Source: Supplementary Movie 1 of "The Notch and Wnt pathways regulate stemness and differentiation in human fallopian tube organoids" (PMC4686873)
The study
The authors grow epithelial cells from healthy human fallopian tubes as 3D organoids in Matrigel, and test how long they can be kept, which cell types they contain, and what Wnt and Notch signalling do in them.

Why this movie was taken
It is part of the basic description of long-term cultures. An organoid culture about 10 months old (passage 13) was broken into pieces by pipetting, replated in fresh Matrigel and filmed immediately afterwards. The standard medium contains Wnt3A, RSPO1, EGF, noggin, FGF10, and ROCK and TGF-β receptor kinase inhibitors. The images are greyscale; no fluorescent marker is mentioned, and the exact imaging mode is not stated. Single view, opening with a title card. The caption gives 72 h of filming; the printed clock appears to read about 69 h in the last frame, but is hard to read. The frame interval is not stated. There is a scale bar at bottom left, but its value is not legible.

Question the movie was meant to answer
What do fragments of a long-term organoid culture do after passaging, in shape, size and internal structure, and when?

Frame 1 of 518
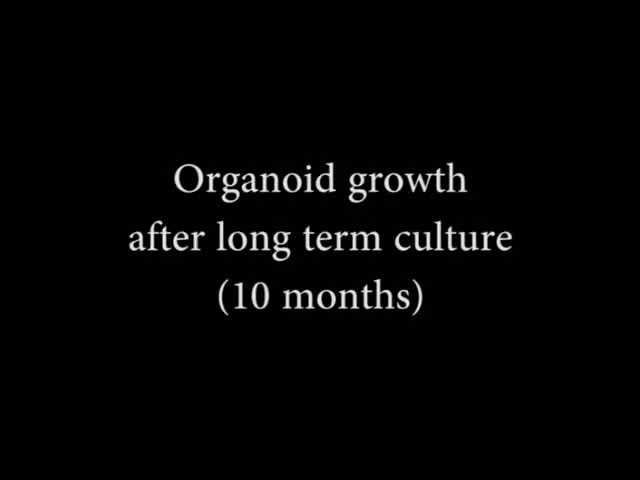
The system is the epithelium that lines the human fallopian tube, grown without its stroma. In the tube, this single polarised layer mixes ciliated cells, which help move gametes and embryo, with secretory cells, which condition the luminal fluid. In Matrigel, such cells typically form closed hollow spheres, with their basal side on the matrix and their apical side facing a lumen. The medium stands in for the missing niche: Wnt3A and RSPO1 sustain Wnt signalling, EGF and FGF10 drive growth, noggin blocks BMP, and the ROCK and TGF-β receptor inhibitors limit death after dissociation and growth arrest.

Pipetting has torn these organoids into pieces, breaking cell contacts and opening lumens. To recover, the surviving cells would have to reseal the sheet, re-establish polarity, pump fluid into a new lumen and divide. Doing so after about 10 months and 13 passages would suggest that cells able to renew the epithelium persist, although a movie without lineage labels cannot identify them or separate swelling from proliferation.

No cells are visible yet: the opening card gives only the culture's age and announces growth, so the fragments' starting state, including how many are viable, remains to be seen.

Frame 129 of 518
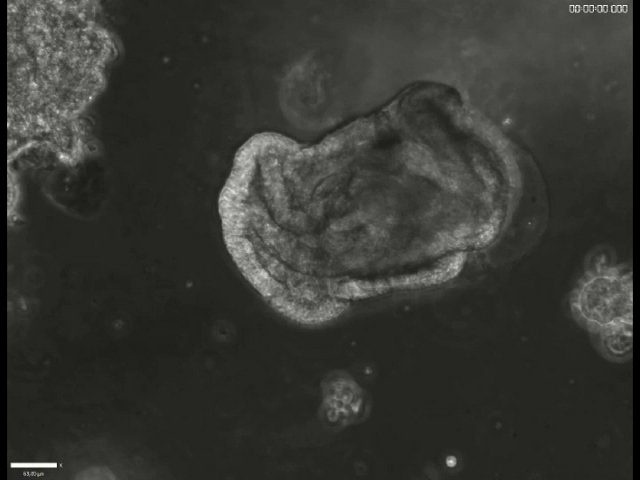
At time zero on the movie's clock, the epithelium has survived pipetting largely as connected sheet rather than single cells. The fragment seen whole looks like a collapsed organoid: its wall is thick and finely striated across its depth, as expected of tall columnar cells packed side by side, and it buckles into creases over the interior. The likely cause is loss of luminal fluid, since a torn sphere cannot hold the pressure that keeps its wall taut. A possible tear is visible: the thick lower wall stops abruptly at a blunt end, just where a thin, clear contour bulges from the thinner end of the fragment. A sharp infolding, or a wall leaving focus, could look the same.

Because most cell contacts persist here, this piece probably needs only to close such an edge and refill. The small clusters nearby, with rounded outlines and little visible lumen, would have to rebuild more, and a large granular mass beyond the thick end, cut off by the edge of view, shows no clear wall yet. The clear contour could be a stretched membrane, a bleb or leftover matrix. Growth and viability cannot yet be judged.

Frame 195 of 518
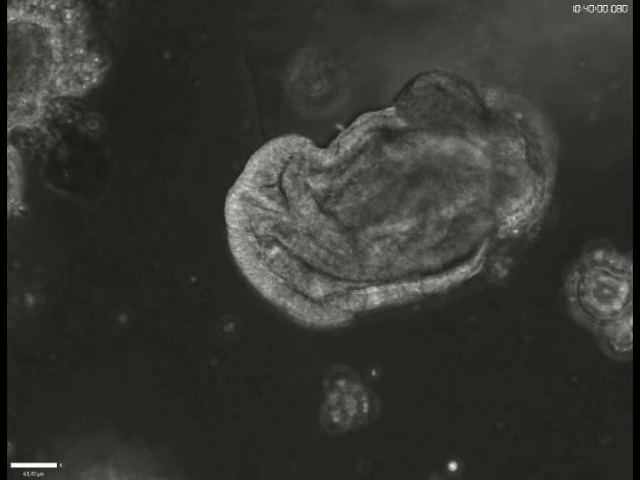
Over the first 10 h 40 min the large fragment remodels the sheet it kept rather than simply reinflating. Its columnar wall stays thick and striated, and the blurred creases sharpen within about 5 h into narrow clefts. These are probably opposed apical surfaces pressed together, although a focus shift could sharpen them too.

The blunt end of the lower wall lengthens, tapers and bends toward the far end of the fragment by about 9 h, as expected if a torn margin is starting to close, while small rounded bodies collect outside the remaining gap from about 5 h. Just beyond it, the epithelium advances by roughly two-thirds of a scale-bar length into the space inside the thin contour, which suggests that the contour was a leftover matrix sleeve or thin membrane rather than a passing bleb. A darker dome rounds up along the upper edge, perhaps over trapped fluid or an unfurling fold.

The neighbouring cluster becomes ring-like by about 7 h, consistent with cells polarising around a new lumen. Within about 3 h a curved wall appears in the granular mass beyond the thick end, so it is probably another organoid seen in part. The small cluster barely changes. No divisions are resolvable, so this looks like rearrangement and perhaps local swelling, not demonstrated growth.

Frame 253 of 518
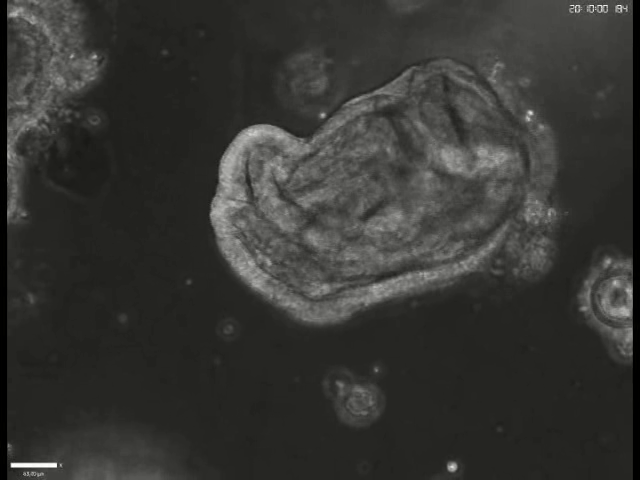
The large fragment now seems to be closing into one sac. The tapered end of its lower wall swings toward the far end, and by about 19 h a smooth wall runs from one toward the other across most of the former gap. As this happens, a granular ball appears outside the gap at about 15 h and grows, as if damaged cells or debris are being squeezed out or left behind while the margin closes. I earlier read all of that zone as advancing epithelium; part of it was probably this excluded material. True fusion of the edges cannot be seen, and a change of focal plane could exaggerate the joining.

The dome along the upper edge broadens and its outer outline merges more smoothly with the main body, but a dark fold and a bright band still separate it inside. At the thick end the sheet bulges outward by about a quarter of a scale-bar length and its wall becomes thinner and more even. This fits fluid beginning to accumulate behind a closing wall and stretching columnar cells, though unfurling folds could contribute. Many creases remain.

The ring-shaped neighbour shows a clearer cavity, and the small cluster rounds up, suggesting slower self-organisation. Divisions remain unresolved.

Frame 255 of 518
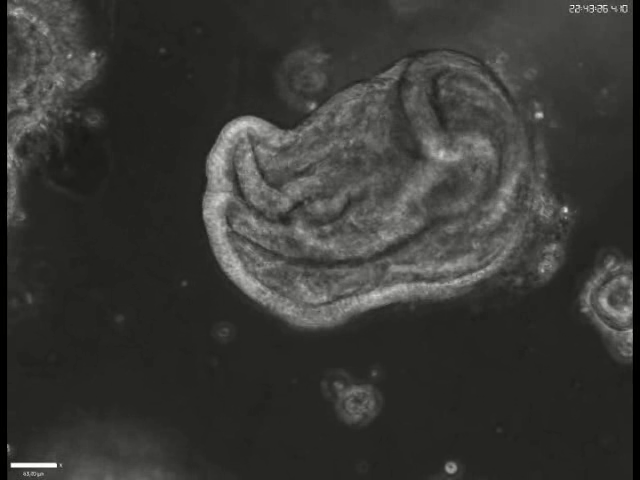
The large organoid continues to expand modestly while keeping a deeply folded epithelium, and its outer wall now looks closed. The lower wall, which earlier ended abruptly, runs without visible interruption around the far end, with the granular debris left outside it. The outline also reaches about a fifth of a scale-bar length farther out at the thick end and extends over the former dome, and the wall is thinner and more even, which fits fluid slowly filling a sealed lumen, with growth possible but unproven. The clock skips from 20 h 10 min to about 22 h 33 min, and almost nothing changes in the next 10 min, so the apparent jump is hours of slower remodelling, combined with a probable focus shift.

Inside, the former creases now appear as thick, continuous bands edged by dark clefts, probably infolded epithelium; some may have been present but blurred. The tube's own mucosa is strongly folded, but these could equally be leftovers of collapse. One band still sets off the former dome from the main body.

Loose material outside the far end is displaced and partly dispersed, consistent with excluded debris. The small cluster barely changes.

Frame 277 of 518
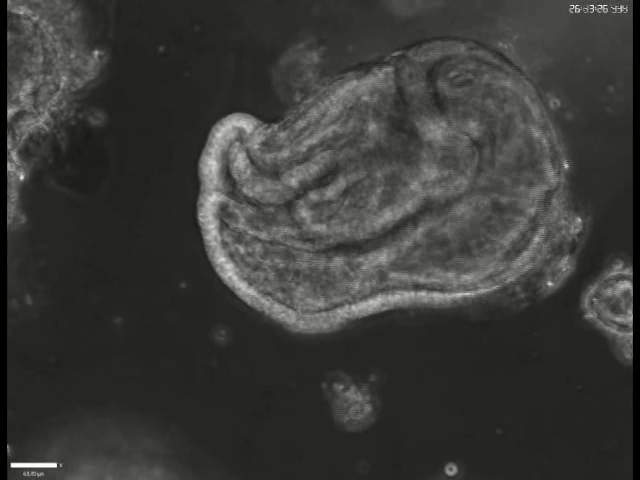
The organoid inflates unevenly, mostly at the end that includes the former dome. From 22 h 43 min to about 26 h, this end swells steadily by more than half a scale-bar length and pushes the excluded debris ahead of it. The opposite thick columnar wall moves out only slightly. A focus shift alone would not explain this gradual, one-sided displacement, so fluid accumulation in a sealed lumen looks more likely. If the lumen is continuous, the same pressure would deform thinner or less supported epithelium first.

The epithelium there also seems to spend its stored folds. The band dividing off the dome shortens and fades, and the nearby infoldings flatten, while clefts near the thick end persist. This favours leftover collapse creases over stable mucosa-like folds in this region, although cell division could add area. Comb-like edging on the far wall is probably video interlacing, not cilia.

The small cluster below loses its clear ring and looks granular, through poorer focus, rearrangement or cell damage.

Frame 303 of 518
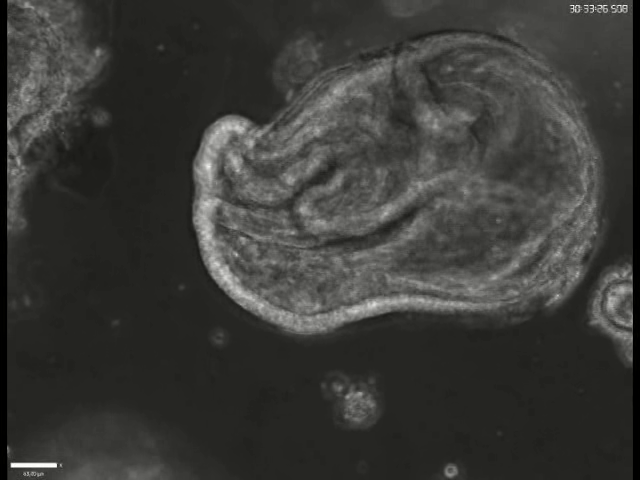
The organoid keeps inflating mainly at its thinner end, fast enough to strain its surroundings. From about 26 h 13 min to 30 h 33 min, the epithelium there advances steadily by roughly three-quarters of a scale-bar length, while the thick columnar wall opposite moves out only slightly. Excluded debris is no longer just pushed ahead, but is caught up and flattened against the wall. The ring-shaped neighbour also shifts away while more distant particles stay put, which argues against stage drift and suggests that force is transmitted through the Matrigel.

Inside the swelling end, the interior becomes darker and more open as nearby folds spread apart, consistent with fluid separating opposed surfaces. The wall becomes streaked with fine parallel lines, probably stretched or overlapping sheets mixed with compressed debris. Deep clefts near the thick end and the concave lower wall persist, so the organoid is not yet uniformly taut. Divisions remain unresolved.

The small cluster looks rounder and sharper, so its earlier granularity was more likely focus or rearrangement than progressive damage.

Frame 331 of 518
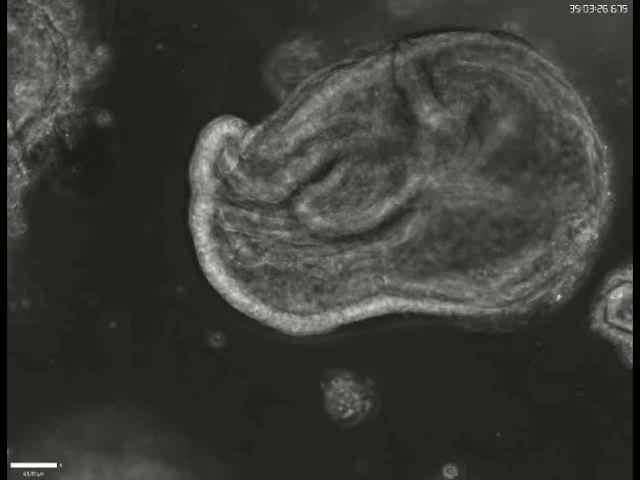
The organoid swells more slowly, then begins to give way. From 30 h 33 min to about 34 h 53 min the thinner end advances by about two-fifths of a scale-bar length, a little over half the gain of the previous four hours, while the thick wall opposite moves outward slightly. Rising wall tension, matrix resistance, slower secretion or a small leak could each explain the slowing, as could expansion out of the plane. In the last 10 min, to 35 h 03 min, the whole thinner end draws in by nearly a fifth of a scale-bar length, too fast to be part of that slowing, so luminal fluid has probably begun to escape.

Inside the swollen end, the central fold loses its outer reach and a fine, dark-spotted mosaic appears, probably flattened epithelium seen face-on. Deep clefts near the thick end and the dividing fold above persist, so stored folds are not yet used up. The debris thins into scattered particles on the outer surface and a granular patch.

Between about 32 and 33 h, the small cluster draws its adjoining rounded body into one compact mass. This fits cells strengthening their contacts, without yet a clear lumen. Divisions remain unresolved.

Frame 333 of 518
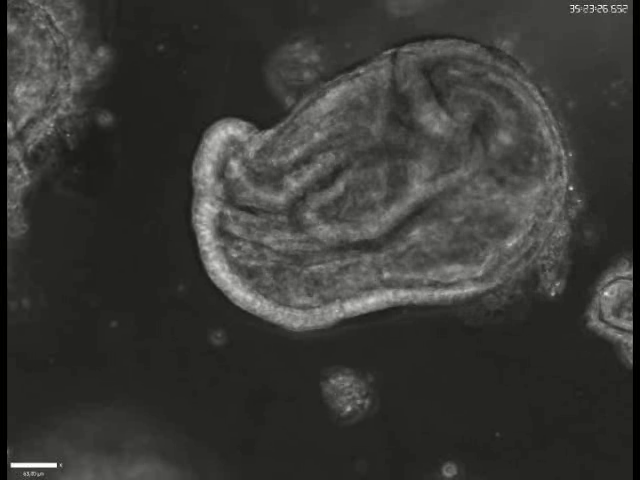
The small draw-in becomes a sudden collapse, most likely because the organoid's pressurised epithelium gave way and luminal fluid escaped. Between 35 h 03 min and 35 h 13 min the swollen end recoils by roughly 0.8 of a scale-bar length, or about one scale-bar length from its peak 20 min earlier, back to about the reach it had at 27 h; it barely moves in the next 10 min. Some eight hours of net swelling there are thus lost in minutes, far too fast for cell loss or growth arrest. Active contraction is possible, but less likely with ROCK inhibited. No breach is visible. The granular debris left hanging outside the retracted wall could mark it, or may just have peeled off.

The ring-shaped neighbour, the small cluster and particles beyond the thick end all shift slightly toward the organoid, each from its own side. This excludes stage drift and supports elastic strain in the Matrigel. The central and dividing folds deepen again, so those that had flattened were at least partly unfolded reversibly by pressure. The sac remains partly filled, so pressure probably fell until the leak closed or slowed; resealing is not yet shown.

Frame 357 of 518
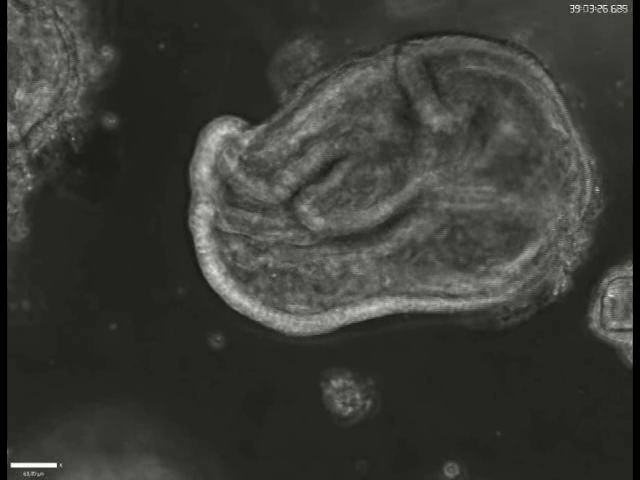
The organoid is refilling, so its epithelium has probably resealed, or at least leaks more slowly than it secretes. The thinner end begins to move out again within the first hour and, by 39 h 03 min, has regained about half a scale-bar length, roughly two-thirds of what it lost in the collapse. Sudden deflation followed by hours of recovery fits a pressure-release cycle, as known from other fluid-filled epithelial cysts: secretion raises tension, a weak spot opens, then cell contacts close it. The breach and its repair remain unseen.

The same region yields again: the outer reach of the central fold fades and the dark interior widens, while the thick columnar wall barely advances. This supports reversible unfolding under pressure, with no need for new cells, though division could contribute. The dividing fold and deep clefts near the thick end persist. The hanging debris is flattened back against the advancing wall.

The ring-shaped neighbour's cavity looks more angular, perhaps from folding or compression; the small cluster barely changes.

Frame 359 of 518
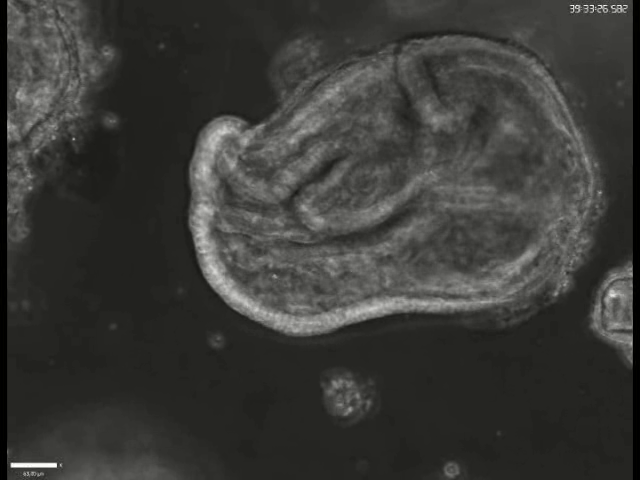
The organoid keeps refilling slowly, with no new collapse. Between 39 h 03 min and 39 h 33 min, the epithelium at the thinner end creeps outward by less than a tenth of a scale-bar length, carrying the attached debris with it. This is close to the average pace since the deflation, so neither a growing leak nor strong mechanical resistance yet appears to be stopping the probable net secretion into the lumen. The ring-shaped neighbour shifts very slightly in the same direction, in keeping with force passing through the Matrigel.

The thick columnar wall, its deep clefts and the dividing fold barely change, so the thinner end still takes most of the strain. The small cluster shows no clear change.

The neighbour's cavity now looks rounder at its upper corner as the comb-like lines disappear, so the angularity I attributed to folding or compression was probably in part a video artefact.

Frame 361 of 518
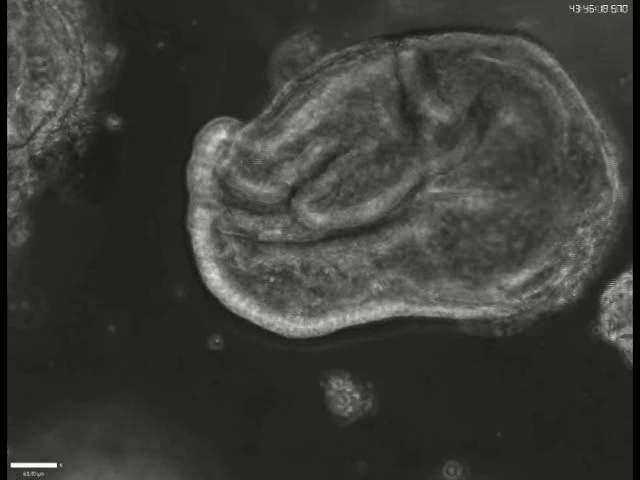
The organoid has kept inflating at its thinner end, now to about the reach it had before the collapse or slightly beyond. The clock skips from 39 h 33 min to about 43 h 46 min, over which the epithelium there advances by nearly half a scale-bar length, close to the earlier refilling pace. The simplest reading is that the leak stayed shut while fluid secretion continued, although another brief collapse and refill in the gap cannot be excluded. The thick columnar wall shifts outward only slightly, so the thinner region still yields most.

The ring-shaped neighbour moves away again, as expected if the swelling pushes through the Matrigel. Its clear cavity is replaced by a granular surface, probably because focus changed across the gap rather than because its lumen was lost.

The central fold now runs as a continuous band into the swollen end despite the greater inflation, so its earlier fading was probably partly a focus effect, not only unfolding. New cells remain undemonstrated.

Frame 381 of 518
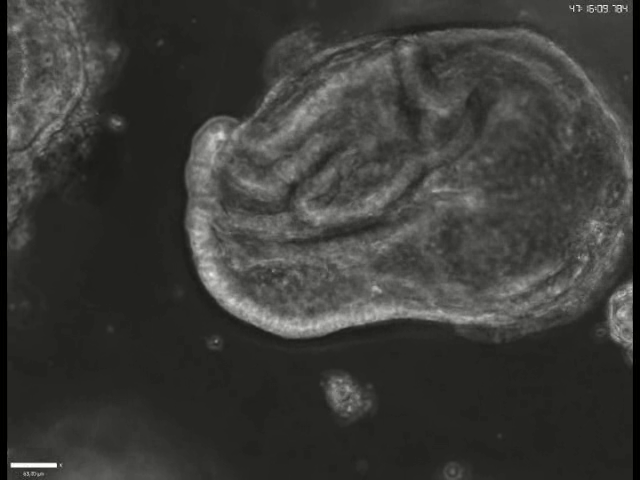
The organoid now swells past the size at which it gave way at about 35 h, and this time its epithelium holds. Between 43 h 46 min and 47 h 16 min, the thinner end advances steadily by about a quarter to a third of a scale-bar length, somewhat slower than during refilling, and no recoil is visible. Net fluid secretion into a closed lumen still fits best. Surviving a greater reach suggests that failure is not set by size alone: the weak spot may have resealed firmly, the Matrigel may have yielded, or added cells or unfolded area may have lowered wall tension.

The thick columnar wall and its deep clefts hardly move, while the speckled, probably face-on epithelium covers more of the swollen end. The ring-shaped neighbour is pushed farther away.

Within the streaked outer layer, a bright granular patch forms, briefly looks ring-like near 46 h 46 min, then spreads. It could be rearranging debris or a dying, extruded cell; a division cannot be identified. The small cluster barely changes.

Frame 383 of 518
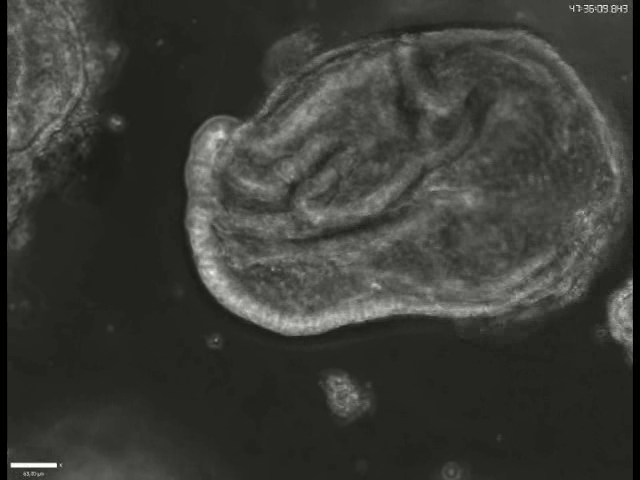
The organoid's hold has failed: its epithelium partly deflates again, most likely because a second leak let luminal fluid escape. Within 20 min, between 47 h 16 min and 47 h 36 min, the thinner end recoils by roughly a third of a scale-bar length, undoing about as much swelling as it had gained in the previous three and a half hours. This is too abrupt for slower secretion or cell loss. Active contraction remains possible, but less likely with ROCK inhibited.

The drop is less than half that at 35 h, so the leak may have been smaller or closed sooner, or may still be running. The lower flank of the swollen end, with its granular patch, draws in and leaves faint material outside. A weak spot there is a guess, as no breach is visible. The central fold narrows as tension falls, while the thick columnar wall, its main clefts and the small cluster barely change.

A repeated release at greater reach strengthens the pressure-release cycle and suggests that any repair was not permanently stronger.

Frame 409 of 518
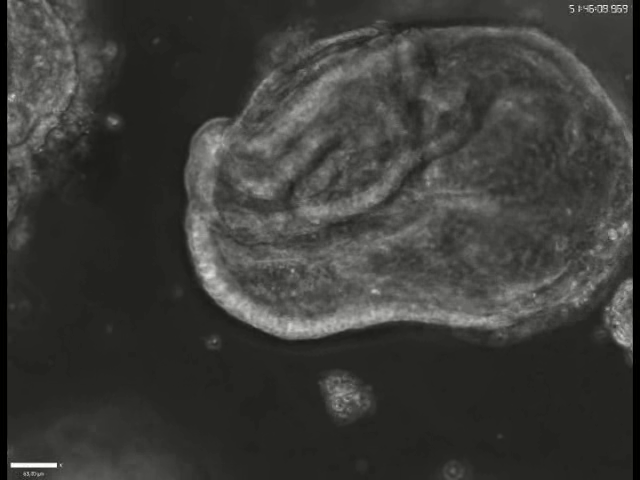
The organoid refills after its second deflation, so its epithelium has probably closed the leak again. The thinner end first draws in about a tenth of a scale-bar length more, to about 47 h 46 min, pauses, and then moves outward steadily; by 51 h 46 min it has regained at least the third of a scale-bar length it lost and passes out of view. The leak thus ran on briefly, until loss roughly balanced secretion and then fell below it.

This time the lower flank also bows outward, while the thick columnar end still barely moves. The long cleft beneath the central fold thins and fades, in keeping with tissue unfolding under pressure, though softer focus contributes.

The organoid cut off by the edge of view beyond the side lobe has its own small release: between about 50 h 46 min and 50 h 56 min its wall and an attached particle draw in by roughly a tenth to a sixth of a scale-bar length, while the large organoid keeps swelling. Sudden release is therefore not peculiar to one sac.

In the outer layer, the granular patch resolves into bright, rounded bodies carried outward with the wall, probably shed or dying cells. The small cluster becomes fuller and more compact, which fits continued adhesion, or growth. Divisions remain unresolved.

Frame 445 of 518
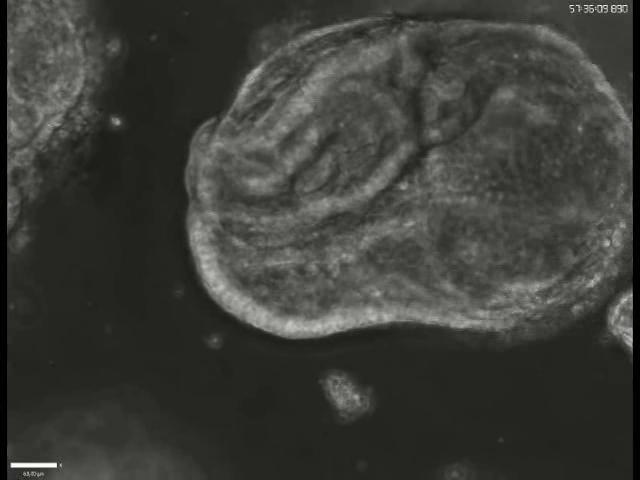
The organoid swells, then partly deflates for the third time, again most likely through a leak in its pressurised epithelium. The thinner end advances until at least 55 h 46 min, carrying the rounded bodies out of view; between 56 h 46 min and 57 h 36 min it recoils to roughly its 51 h 46 min reach. The ring-shaped neighbour eases back too, as expected if the Matrigel is elastically strained. With the peak out of view, the drop cannot be measured. Collapses near 35, 47 and 57 h suggest recurring build-up and release, though a skipped interval could hide another.

The upper wall beside the thick columnar end behaves differently: it gradually bows out by about a quarter of a scale-bar length, flattening the notch beside the small side lobe, and stays out after the recoil. Lasting unfolding, matrix yielding or added cells could explain this. The dividing cleft sharpens before the deflation, so lost pressure alone did not cause it.

The small cluster looks slightly slimmer, so its earlier fullness was probably not growth. Divisions remain unresolved.

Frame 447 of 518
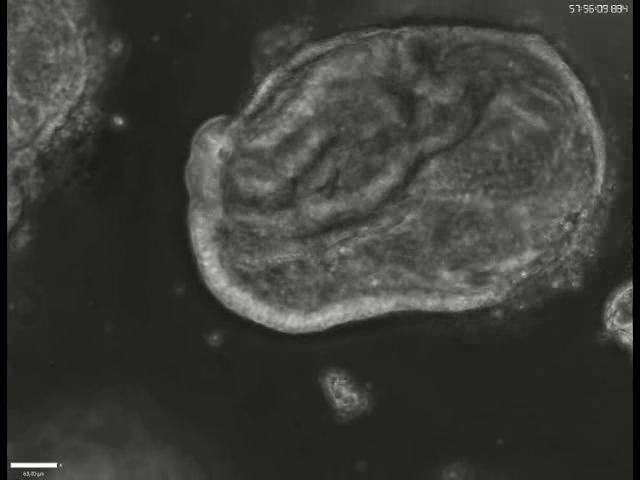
The organoid's third deflation, which I took as largely over, now accelerates: its epithelium suddenly gives up much more volume, probably as a slow leak widens or a second one opens. The lower part of the thinner end draws in by about a quarter of a scale-bar length by 57 h 46 min, then by about another half within 10 min. The ring-shaped neighbour follows inward, while particles beyond the thick end shift slightly the opposite way, also toward the organoid, again indicating elastic matrix rather than drift.

This release reaches more of the sac. The upper wall beside the thick columnar end also falls inward, reopening the notch and leaving the side lobe protruding, so its bowing was largely held by pressure, not lasting as I suggested. The wall at the thinner end looks thicker, as expected when stretched cells regain height.

On the lower flank, the crisp wall gives way to ragged, granular material left hanging outside, much as in earlier deflations. That makes a recurring weak spot there more plausible, but no opening or outflow is visible, and debris could merely obscure an intact wall.

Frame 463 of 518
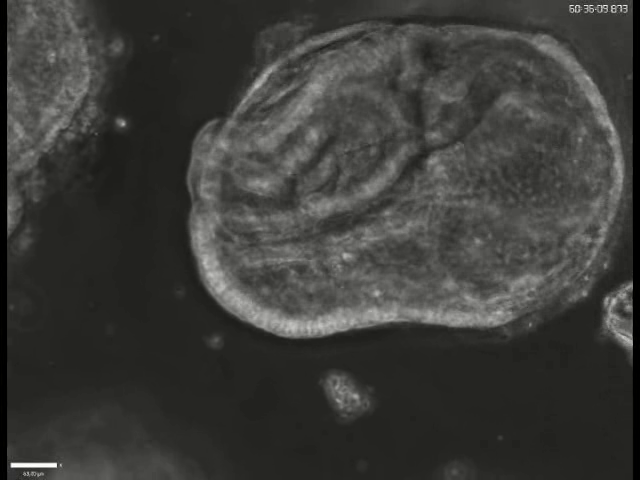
The organoid is refilling for the third time, so its epithelium has probably sealed the leak again, or at least secretes faster than it loses fluid. The lower flank reorganises first: within about 30 min a thin, continuous line of wall becomes visible across the ragged region I proposed as the weak spot, although the flank has moved outward by only about a tenth of a scale-bar length. A wall that becomes continuous before the sac re-expands fits rapid closure there, or an intact wall coming clear of debris. The thinner end stays almost still until about 58 h 46 min, then advances increasingly fast, regaining roughly two-fifths of a scale-bar length by 60 h 36 min.

The upper wall bows out too, flattening the notch and overlapping the side lobe, again consistent with pressure shared across the sac. The thick columnar wall stays nearly fixed.

The dividing cleft sharpens while the sac swells, suggesting a tethered or stable infolding rather than slack tissue, though focus may contribute. The small cluster barely changes; divisions remain unresolved.

